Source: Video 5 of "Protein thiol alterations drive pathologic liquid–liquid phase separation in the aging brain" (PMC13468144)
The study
The authors map chemical modifications of cysteine in proteins of the ageing mouse brain, including oxidation and persulfidation (made with hydrogen sulfide, H2S), and test how these affect protein condensates. One protein studied is G3BP2, a key initiator of stress granules, which has a single cysteine (C73).

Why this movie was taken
It tests added H2S in living cells. Wild-type mouse embryonic fibroblasts expressing wild-type GFP–G3BP2 were given 500 µM sodium arsenite for 15 min to form G3BP2 condensates, then filmed by confocal microscopy. Na2S, an H2S source, was injected to 100 µM during filming, and a second equal dose was given later; the injection times are not stated. The purple-to-yellow signal is presumably GFP–G3BP2 and the grey signal presumably the nucleus stained with Hoechst; the caption does not give the colours. One panel. Methods give one image every 16 s; the printed clock runs from 00:00 to 18:24 min. No scale bar is visible in the frames supplied.

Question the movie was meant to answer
Does adding H2S change the G3BP2 condensates in an arsenite-treated cell, and if so how and when?

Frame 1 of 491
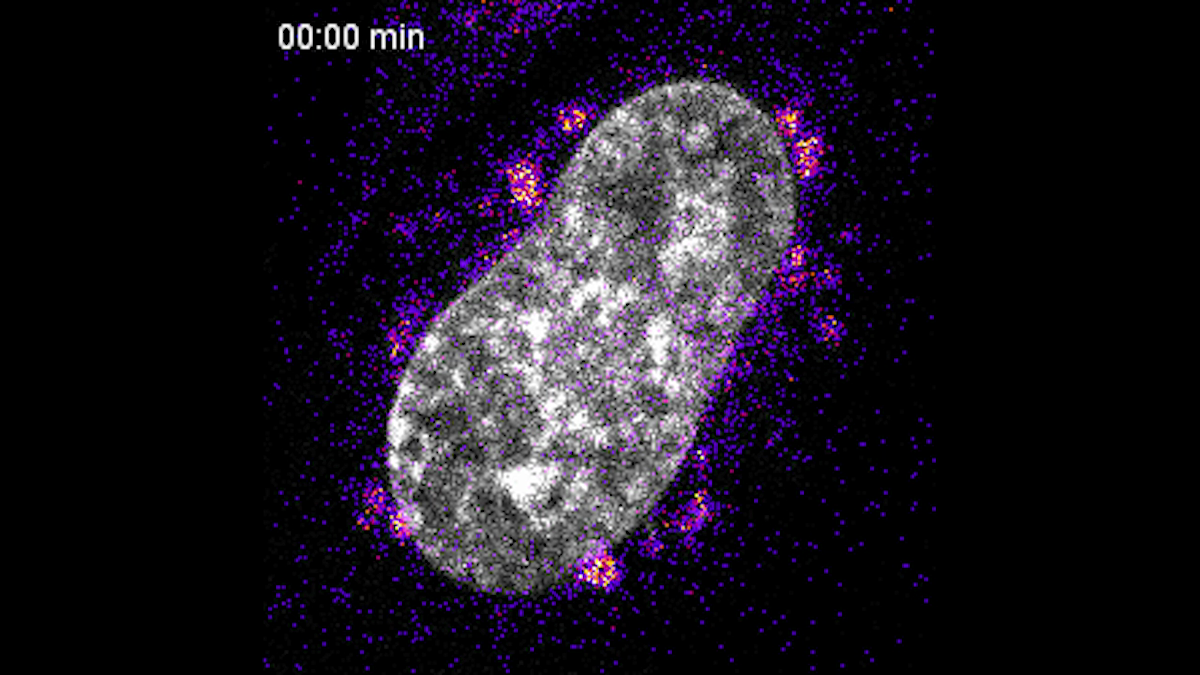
This fibroblast is already in an arsenite stress response, with much of its visible G3BP2 gathered into condensates. GFP–G3BP2 marks roughly ten compact foci in the cytoplasm close around the nucleus, over a faint, diffuse cytoplasmic pool. The nucleus, presumably Hoechst-stained, contains almost no G3BP2 above scattered noise. Its bright clumps are probably the chromocentres typical of mouse cells, and its smooth, sharp rim suggests the cell is intact. The waist could be a lobed nucleus or two overlapping ones.

From other work, arsenite triggers phosphorylation of eIF2α, which stalls translation initiation and releases mRNAs from polysomes. G3BP proteins dimerise through their NTF2-like domain and bind this exposed RNA through their RNA-binding regions, and the resulting network condenses into stress granules. Granules are reversible, continually exchanging protein with the surrounding cytoplasm, and normally dissolve once translation recovers.

The experiment asks whether H2S shifts that balance. G3BP2's only cysteine, C73, lies in the NTF2-like domain, so persulfidation there could plausibly weaken or strengthen assembly. Sulfide might also act indirectly, by binding arsenite or altering the cell's redox state. This frame serves as the starting point, although it cannot show whether the granules are stable or still growing.

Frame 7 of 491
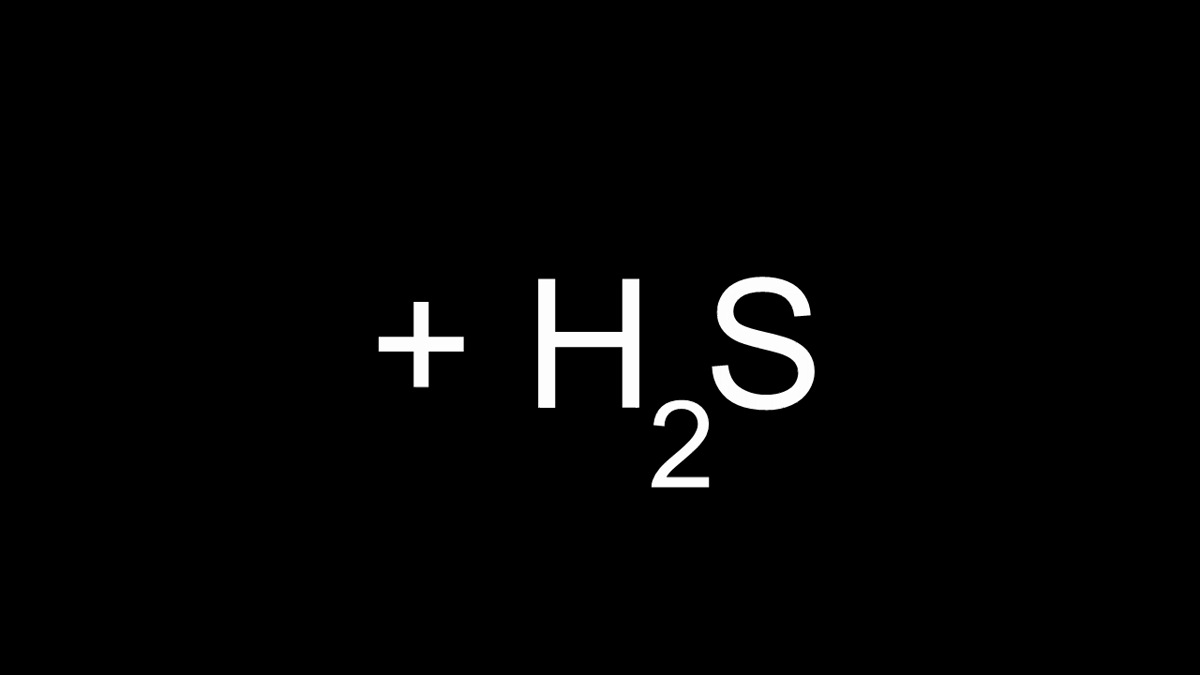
The cell now receives H2S, probably the first of the two Na2S doses, but this title card hides the cell, so no response by the granules can be judged yet. The frames before the card all show the single 00:00 view. The untreated baseline is therefore one time point, and later changes will be hard to separate from granule growth or recovery already under way.

From other work, Na2S in medium near neutral pH becomes a mixture of HS⁻ and H2S, and the uncharged H2S crosses membranes within seconds. Delivery should therefore not be the slow step. H2S does not persulfidate a reduced thiol directly: the cysteine must first be oxidised, or the sulfur must arrive as polysulfide. Arsenite's oxidative stress could prime C73 in this way, though that is a guess. H2S added to cultured human colonic cells in plates disappeared with a half-life of 3–4 min at 37 °C [PMC8165552], so exposure here may also be a brief pulse.

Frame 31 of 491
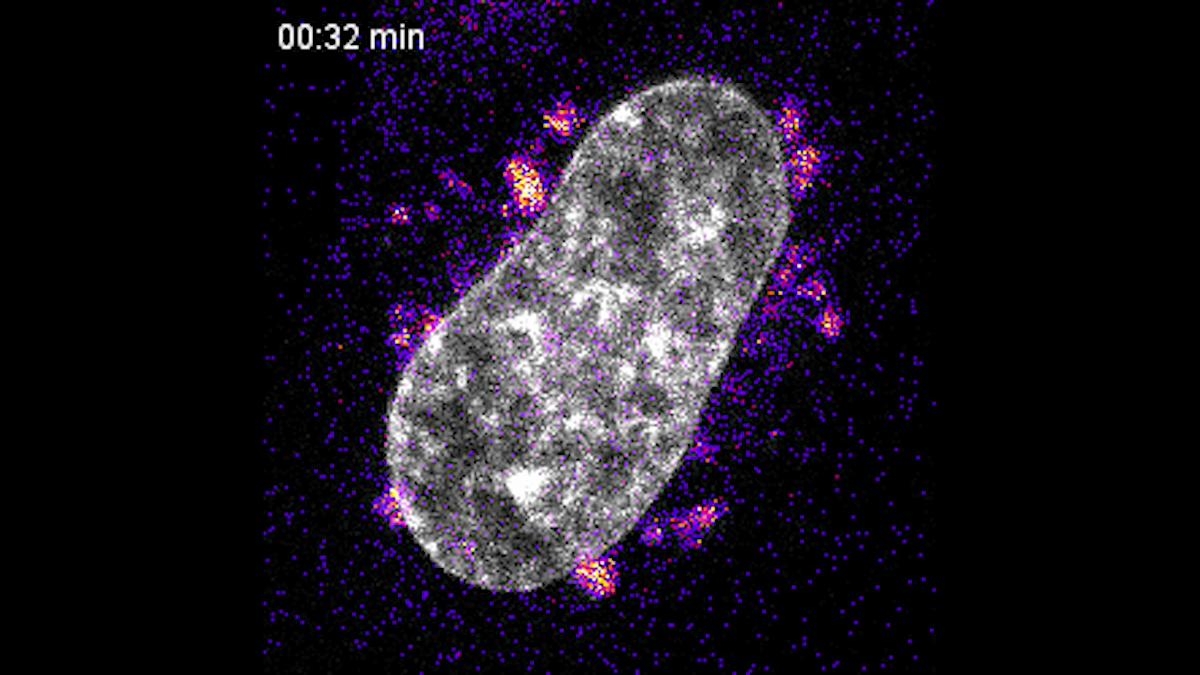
The G3BP2 condensates have survived the first half minute or so of the recording and are brighter than at 00:00, by roughly a fifth in total, so H2S has caused no immediate dissolution. The focus beside the upper lobe and the group on the lower lobe's flank are fuller, and a few small foci now show in the cytoplasm beyond the upper lobe. The cytoplasm between them remains dim, with no rise in the diffuse pool that would suggest large-scale release of G3BP2.

Arsenite-driven growth could add to the gain, but the nuclear rim is also crisper and some chromatin clumps have changed. The optical section has probably moved slightly, perhaps through the injection, and cuts more granules near their middles.

At 00:32 the cell has had at most about 30 s of H2S, if the card marks the real injection time. From other work, G3BP in granules exchanges over seconds to tens of seconds, so loss of binding need not take long to show. A delayed effect therefore remains possible.

The nucleus keeps an unbroken rim with no boundary crossing its waist, favouring one elongated nucleus over the two overlapping ones suggested earlier.

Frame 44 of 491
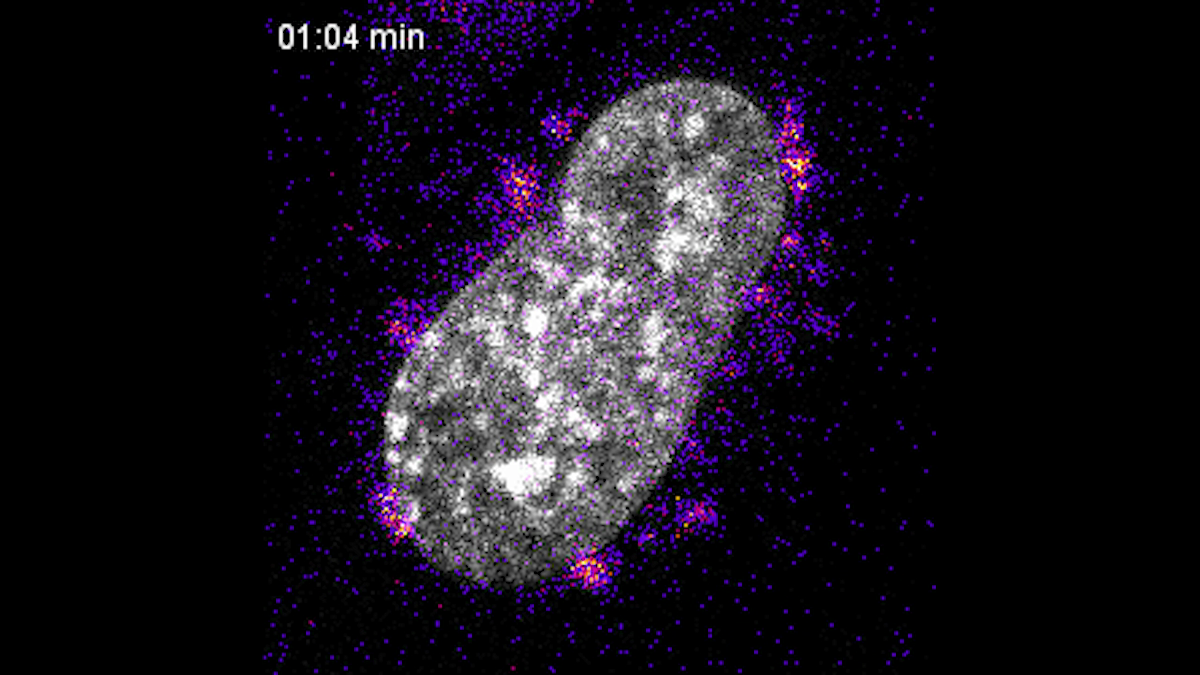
Several G3BP2 condensates are now giving less signal, which could be the start of H2S-driven disassembly, but this interval cannot establish that. The foci beside the upper lobe of the nucleus and those flanking its waist have dimmed and frayed, mostly between 00:48 and 01:04, and the small outlying ones have nearly vanished. The foci at the upper flank and lower pole persist, so any loss is uneven.

The nucleus argues for caution. Its crisp rim has softened, its waist has deepened and different chromatin clumps have appeared, starting by 00:48. The optical section has probably moved to another height in the cell, through focus drift or a change in cell shape, and granules would then dim without losing protein.

If G3BP2 is truly leaving, its release should raise the diffuse cytoplasmic pool. The haze near the waist hints at this, but it is too grainy to count as evidence. Granules that stay dim once the nuclear rim sharpens again would support dissolution.

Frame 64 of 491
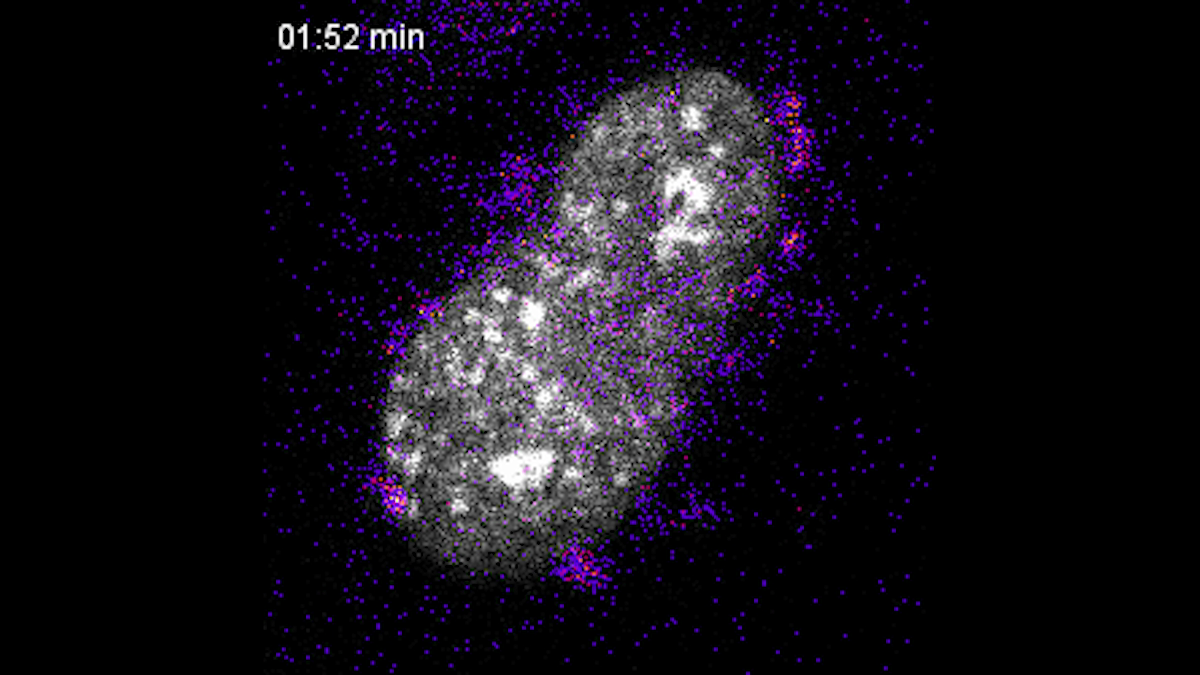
The G3BP2 condensates keep losing signal, down by about half since 01:04, but the cell is also still shifting relative to the optical section, so dissolution remains unproven. The group on the lower lobe's flank and the small neighbour of the focus beside the upper lobe go first, both to haze by 01:20–01:36. The focus beside the upper lobe has itself spread into haze by 01:52, while the upper-flank cluster and the lower-pole focus fade more gradually. The small focus just above the waist brightened slightly around 01:20–01:36 and still stands out, so the condensates are not fading in step.

At the waist, DNA signal falls exactly where G3BP2 haze gathers, while the nuclear rim blurs further. The section is probably leaving the mid-nucleus and grazing a groove filled with cytoplasm, which explains the haze better than G3BP2 entering the nucleus. That weakens my earlier hint that haze here reflects released protein.

H2S-driven loosening of the RNA–G3BP2 network could still be adding to the loss; photobleaching could too.

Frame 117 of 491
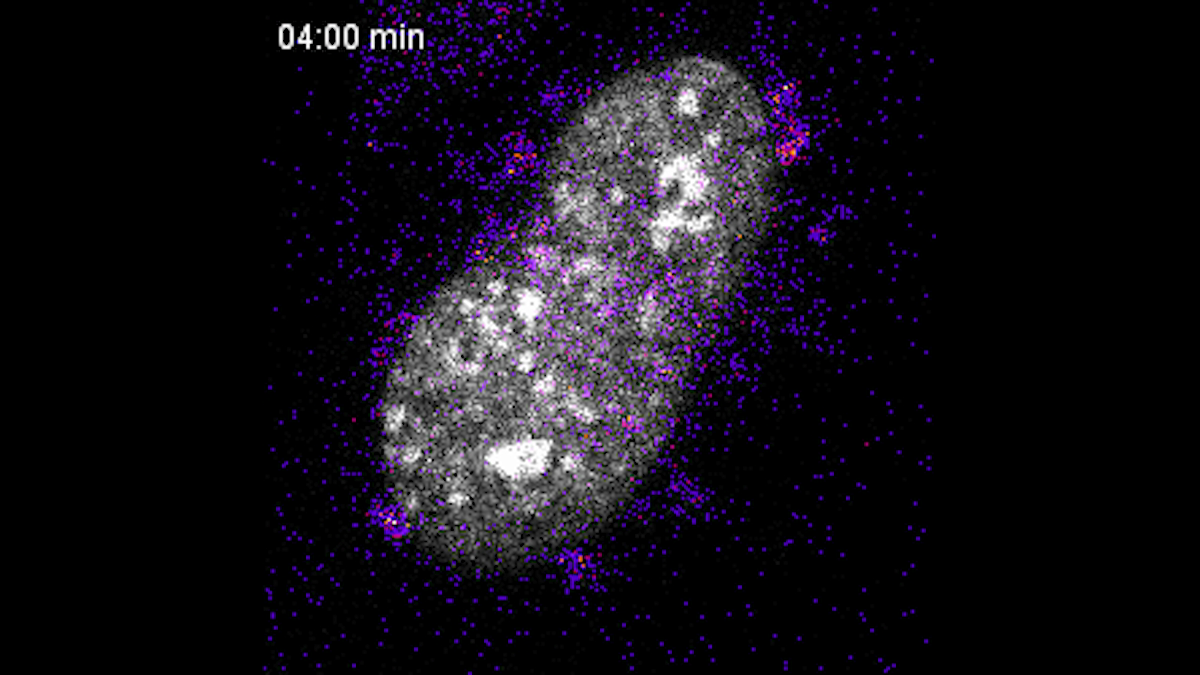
The G3BP2 condensates fall to their lowest signal so far at about 02:56, roughly a fifth of the 00:00 value, then begin to regain some by 04:00. Their visible signal halves between 02:08 and 02:56 although the outline and chromatin of the nucleus change little. That makes some real loss of G3BP2 more plausible here than earlier, although granules at the nuclear edge could leave the section after a smaller shift than the chromatin reveals.

The loss is uneven. The small focus just above the waist fades into the background by about 02:56, and the focus beside the upper lobe is almost all haze. The focus low on the lower lobe, on the same side as the one beside the upper lobe, holds most of its signal and keeps a core. The upper-flank cluster dims around 02:56 but by 04:00 shows two compact spots again, close to their old sites, so either its scaffold persisted or it was briefly out of the section.

DNA signal partly refills the waist by 04:00, so the nucleus is still turning or shifting slightly. No rise in the diffuse pool confirms G3BP2 release.

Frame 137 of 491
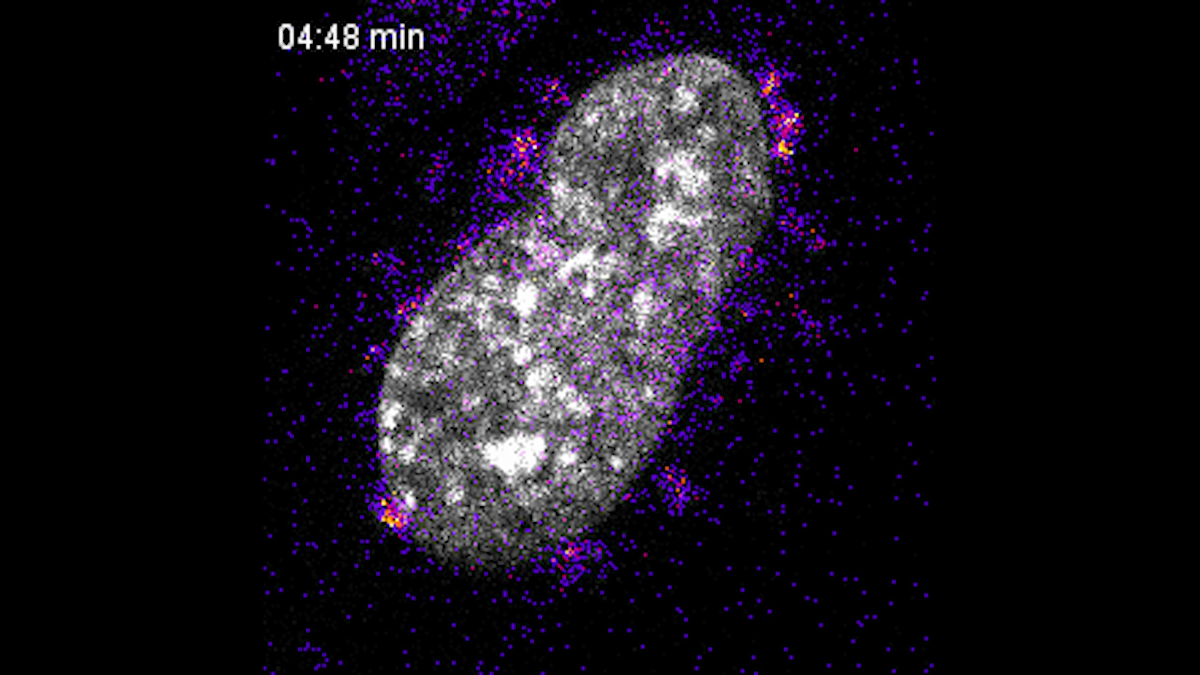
The G3BP2 condensates regain signal together as the nucleus comes back into sharper focus, so much of their earlier fading was probably not loss of protein. Little changes by 04:16. By 04:32 the low focus that persisted on the lower lobe is brighter, and by 04:48 so are the one beside the upper lobe, the upper-flank cluster and, more weakly, the foci near the lower pole. Over the same half minute the nuclear rim sharpens and the waist shows more clearly.

This is the test I set earlier, and it goes against lasting dissolution of these granules. Their return near their old places also argues that the scaffolds persisted.

The match is not complete, however. Until 04:32 the condensates are a quarter to a third dimmer than they were during the fall, at a similar nuclear rim and chromatin pattern; by 04:48 most of that gap has closed. Partial G3BP2 loss, followed by regrowth as H2S escapes and arsenite stress continues, could explain that lag, although a slightly different tilt of the cell could too.

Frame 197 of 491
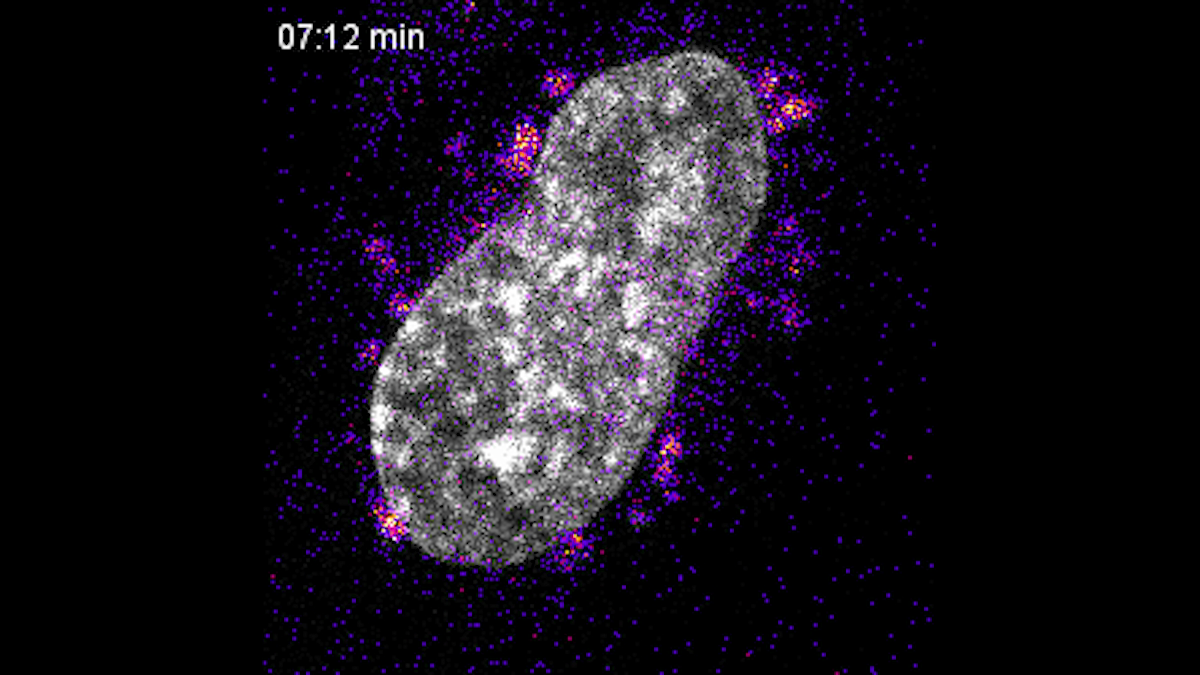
The G3BP2 condensates persist and, if anything, look stronger about seven minutes into the recording, so the H2S given so far has not dissolved them. The focus beside the upper lobe brightens and tightens by 05:36 and stays bright, with the small focus above it. The upper-flank cluster, at first a chain along the nuclear rim, rearranges by 05:52 into a clump pointing away from it. That suggests adjoining granules shifting or partly merging, though rotation could look similar.

Small foci flicker beside the waist, and by 07:12 several stand out on both sides as the nuclear rim reaches its sharpest in this interval. Most are therefore probably returning to the section rather than newly assembled. Continued G3BP2 recruitment under lingering stress remains possible, especially for the focus beside the upper lobe. The recovery also argues against photobleaching as the main cause of the early dimming. With the nucleus back in focus, this is a better baseline for the second dose.

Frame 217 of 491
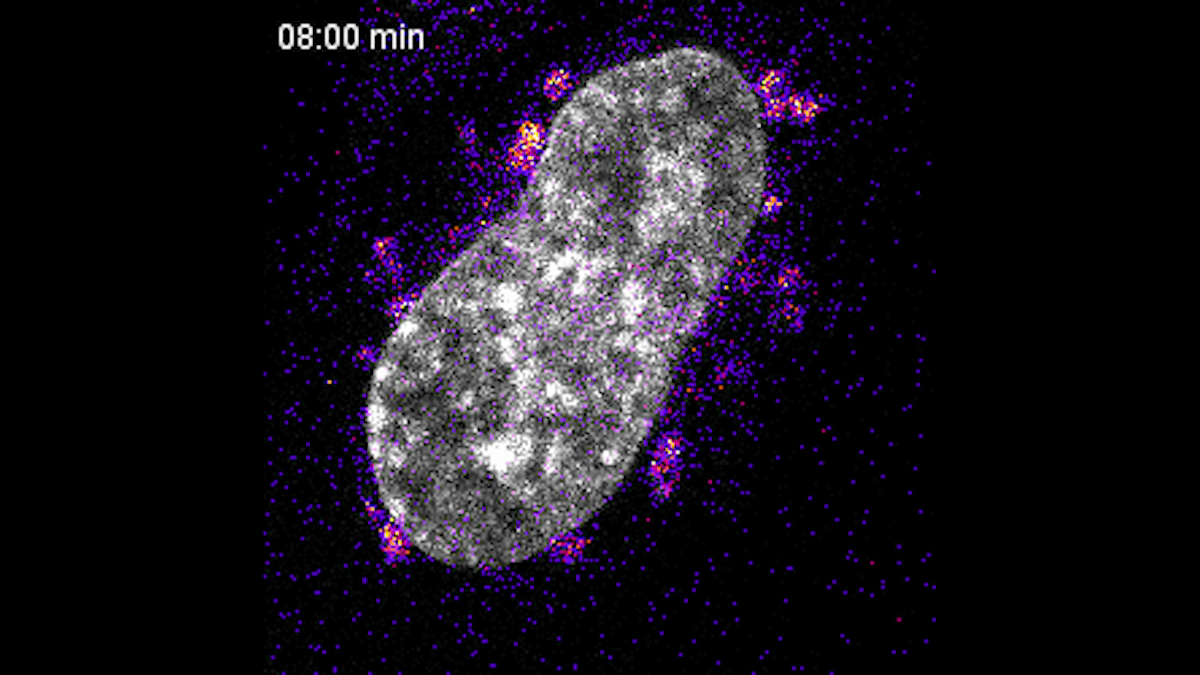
The G3BP2 condensates hold steady about eight minutes into the recording, with no sign of dissolution. The nucleus helps here: its rim stays sharp and its chromatin clumps keep their pattern, so the section is fairly stable and the granules' persistence is more trustworthy than before. The focus beside the upper lobe remains bright and compact throughout.

The upper-flank cluster opens from a bright elongated clump into about three adjoining spots by 07:44. Its granules therefore probably touched without coalescing, which weakens my suggestion of partial merging. On the lower lobe's flank, a small satellite present at 07:28 is gone by 07:44, as the larger neighbouring focus lengthens towards its position; it may have joined that focus or left the section.

A small focus appears against the upper lobe's rim only at 08:00. A drifting granule would explain such sudden arrival more easily than new assembly, but one time point cannot decide. The diffuse G3BP2 pool does not visibly rise.

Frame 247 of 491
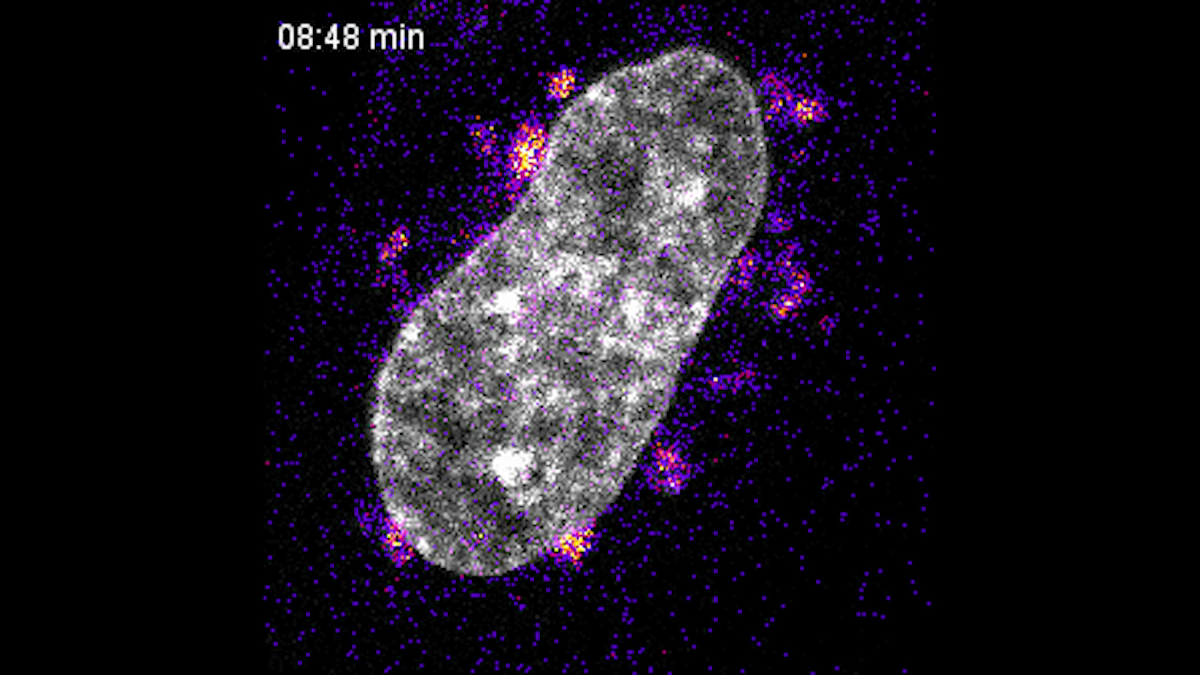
The cell has probably just received its second H2S dose, announced by a title card between the two views, and its G3BP2 condensates have not dissolved. The focus beside the upper lobe is brighter and fuller at 08:48, as are the one at the lower pole and the ragged pair beside the waist. The upper-flank cluster has lost signal on its nuclear side, and the small focus that appeared against the upper lobe's rim at 08:00 has faded to haze, which suits a drifting granule.

These mixed changes cannot be credited to H2S. The nuclear rim is crisper, the waist is shallower on one side and some chromatin clumps differ, so the section or nucleus has shifted slightly, perhaps through the injection itself. The cell has had at most 48 s of the new dose, possibly only seconds. This frame therefore serves better as the second dose's starting point. Granules that dim while the rim stays this sharp would now be stronger evidence of G3BP2 release.

